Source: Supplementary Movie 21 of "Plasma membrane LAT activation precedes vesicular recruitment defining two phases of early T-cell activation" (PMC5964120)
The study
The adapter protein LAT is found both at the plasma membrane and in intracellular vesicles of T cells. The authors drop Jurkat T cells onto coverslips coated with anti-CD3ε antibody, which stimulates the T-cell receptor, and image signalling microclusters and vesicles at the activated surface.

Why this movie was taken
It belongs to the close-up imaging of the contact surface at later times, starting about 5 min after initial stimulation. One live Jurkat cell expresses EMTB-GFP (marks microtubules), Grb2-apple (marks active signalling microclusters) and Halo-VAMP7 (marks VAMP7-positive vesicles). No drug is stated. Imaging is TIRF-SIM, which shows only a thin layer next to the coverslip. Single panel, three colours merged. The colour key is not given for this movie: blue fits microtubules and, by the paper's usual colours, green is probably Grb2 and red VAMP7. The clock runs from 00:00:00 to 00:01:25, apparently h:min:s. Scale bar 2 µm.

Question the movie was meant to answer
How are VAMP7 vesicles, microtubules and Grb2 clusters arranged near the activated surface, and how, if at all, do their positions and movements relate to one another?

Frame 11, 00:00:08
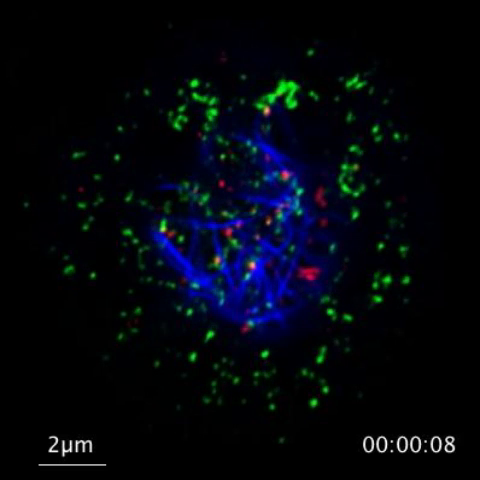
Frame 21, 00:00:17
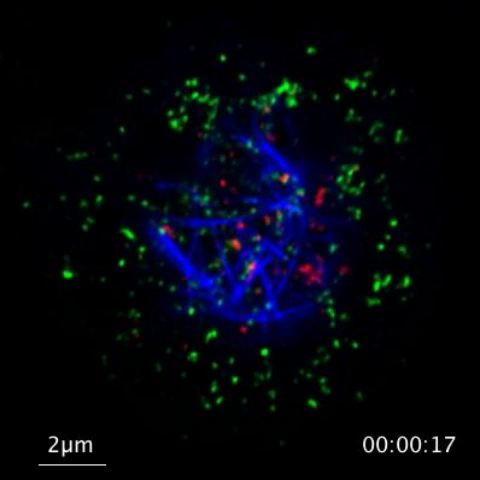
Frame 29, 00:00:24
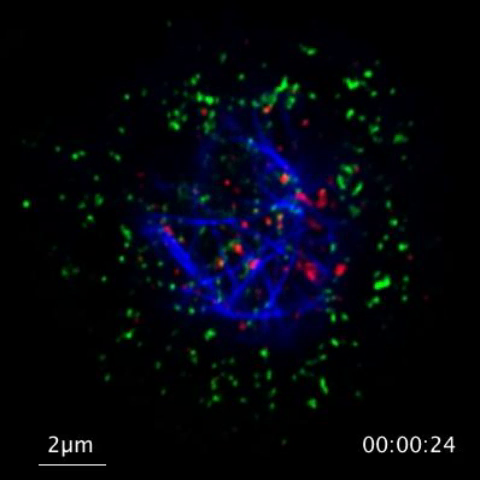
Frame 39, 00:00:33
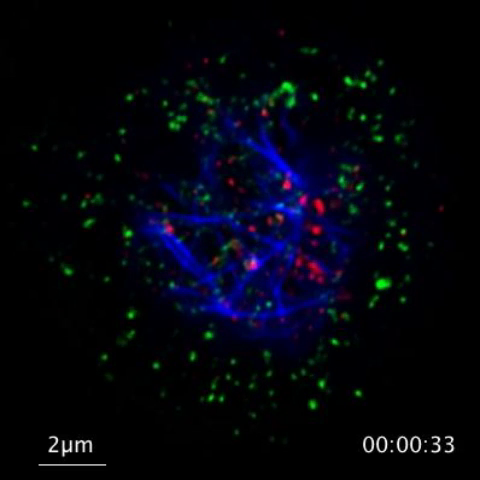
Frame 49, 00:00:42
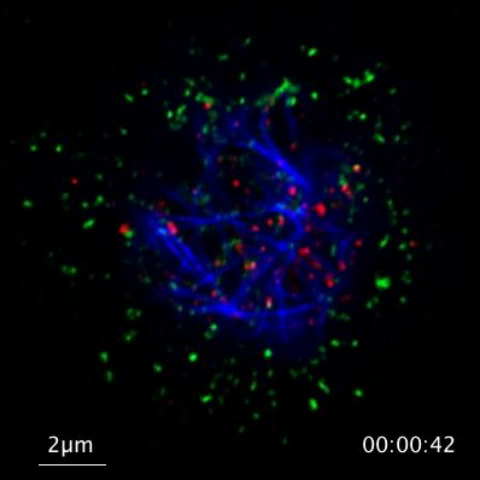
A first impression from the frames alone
VAMP7 builds up on a Grb2 site that was already there and barely moved. Seen: a small Grb2 spot sits at nearly the same place in frames 9, 11, 14, 20, 50 and 59-78. VAMP7 then brightens against it from about frame 81 and by 92-98 forms one of the brightest bodies in the cell, with Grb2 still overlapping. This reverses note 8, which read Grb2 as joining a vesicle. Inference: a long-lived signalling site may capture or nucleate a VAMP7 compartment, so Grb2 would mark the place before the membrane arrives. Chance descent of flank-pool membrane onto the site is the main alternative, since the pool is adjacent.

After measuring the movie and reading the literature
A vesicle reaches an existing signalling spot
In one event in one cell, a vesicle carrying VAMP7 moved about half a micrometre to a small Grb2 signalling spot that had stayed almost still for over a minute, and it brightened there; the authors already show this same event in their Figure 5i and Movie 23.

The tests that matter most for the first reader's interpretation came out negative or could not be run. Capture by the Grb2 site needs VAMP7 to collect at such sites more than elsewhere. In this cell 5 of 45 Grb2 spots gained VAMP7 appreciably (11%), against 14% of Grb2-free positions; near the pool it was 1 of 4 against 18%. Whether membrane fuses there needs labels this cell did not carry.

The observation itself holds, as one event in one cell. A Grb2 spot on the right flank of the microtubule network is found within 0.12 um of the same place in 49 of 49 time points, something only 1 of 66-67 initial Grb2 spots does, this one; a looser radius is passed by many spots. It fluctuates and sometimes shows two lobes. VAMP7 arrives late, and the body there ends as the cell's brightest, by a small margin. Grb2 remains visible beside it. An equally bright vesicle elsewhere has a fifth of the green, though other bright vesicles show more, so some bleed-through is possible.

VAMP7 does not simply build up in place. A body about 0.55 um away in frames 60-70 moves in by frame 86, dims to under half, then recovers. It ends about three times brighter than its dimmest, but only 1.1-1.5 times brighter than before it left. Until frame 80 it is joined to the neighbouring pool, so it may have been a branch of that pool. Arrival is seen. Microtubule transport is the authors' reading, which I did not measure; the single nocodazole cell, where VAMP7 hardly redistributes, agrees. Re-entry into the TIRF layer or merging could explain the recovery; neither was tested.

The event is already published. Supplementary Movie 23 and Fig. 5i show this vesicle reaching this Grb2 spot: scaled down, the movie lands on one place in the main movie in 7 of 7 frames tested. Movie 22 comes from the same cell, so neither is an independent repeat. The authors further show Grb2 before VAMP7 (Fig. 2d), VAMP7 arriving at existing LAT/Grb2 clusters (Fig. 7; Supplementary Fig. 5), and vesicles slowing and brightening at the surface (Fig. 6). Their ZAP-70 analysis, with randomization, supports association better than this cell does. A later review generalizes the idea.

Verdict: a real event, rightly ordered, already in the source paper. Only its intensity trace is left, and capture remains unproven.

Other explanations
All concern this one event. 
(1) Chance arrival from the adjacent pool: about 50% as the cause, same description. For: 5 of 45 sites gain over 40 against 14% of Grb2-free pixels; near the pool 1 of 4 sites against 18%; over 100, 1 of 42 sites against 2.7%. Against: the authors' ZAP-70 analysis finds contact above Costes randomization. 
(2) The site nucleates a VAMP7 compartment: about 5%. Against: VAMP7 is seen approaching from 0.55 um away. 
(3) The moving body is a tubule or branch of the pool rather than one separate vesicle: about 25%. For: joined to the pool through frame 80, V-shaped at frames 76-80. Against: it is separate from frame 82, and the authors track it as one vesicle. 
(4) Early and late Grb2 spots differ: about 10%. For: wide intensity swings, two lobes, and a loose 8 px test that many places pass. Against: 49 of 49 within 4 px, matched by 1 of 67 spots, this one. 
(5) Late Grb2 is VAMP7 bleed-through: about 15%. For: green 90th percentile 29.3 at other bright vesicles, close to the 24-50 here. Against: equally bright body with green 5, and green peak about 2 px off the red. 
(6) Drift or display scaling: about 2%. Against: static spot, fixed registration with Movie 23.

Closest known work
PMC5964120 (source, opened): the same cell, vesicle and Grb2 spot, same order. It also reports, in other cells, slowing, trapping and VAMP7 brightening at the surface. Left as new: only the intensity and position trace of this one event. 
PMC7870797 (opened by keyword passages): review from the same line of work; vesicles dock, fuse or kiss-and-run at microclusters and maintain signalling. Same idea, more general. 
PMC7916135 (opened by keyword passages): TIRF of LAT with VAMP7 at activation sites; no Grb2-first single-site track seen in those passages. 
PMC6599081 (not opened; abstract): GMAP210 captures VAMP7-decorated vesicles; different site (Golgi). 
Purbhoo 2010 and Larghi 2013: seen only as citations.

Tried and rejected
Site-against-random gain test: came out against capture (5 of 45, 11%, against 14%; with other cut-offs 9.5%, 11.8%, 4.2% against 12.1%). 
Overlap of VAMP7 peaks with Grb2: 85% against 37% shifted at first, but colour bleed makes much of it: with 10-20% of red subtracted from green, 0.42 against 0.30 and 0.32 against 0.28 (threshold 20), or 0.30 against 0.20 and 0.23 against 0.19 (threshold 30). Some excess remains; not relied on. 
Grb2 rise after arrival, relative to whole-frame green: 505-887 (frames 72-84) to 834-1,072 (86-98). Not claimed: ranges overlap, earlier values reach 1,309, and bleed could supply it. 
Loose (8 px) persistence test: 13 of 67 spots pass, so it is uninformative. 
Corrected from the first draft: rise quoted against the minimum only; "within 14 s"; Movie 22 unanalysed; "separate vesicle" stated too firmly. First script failed. 
Not possible here: raw channels, LAT label, pH-sensitive VAMP7, many cells.

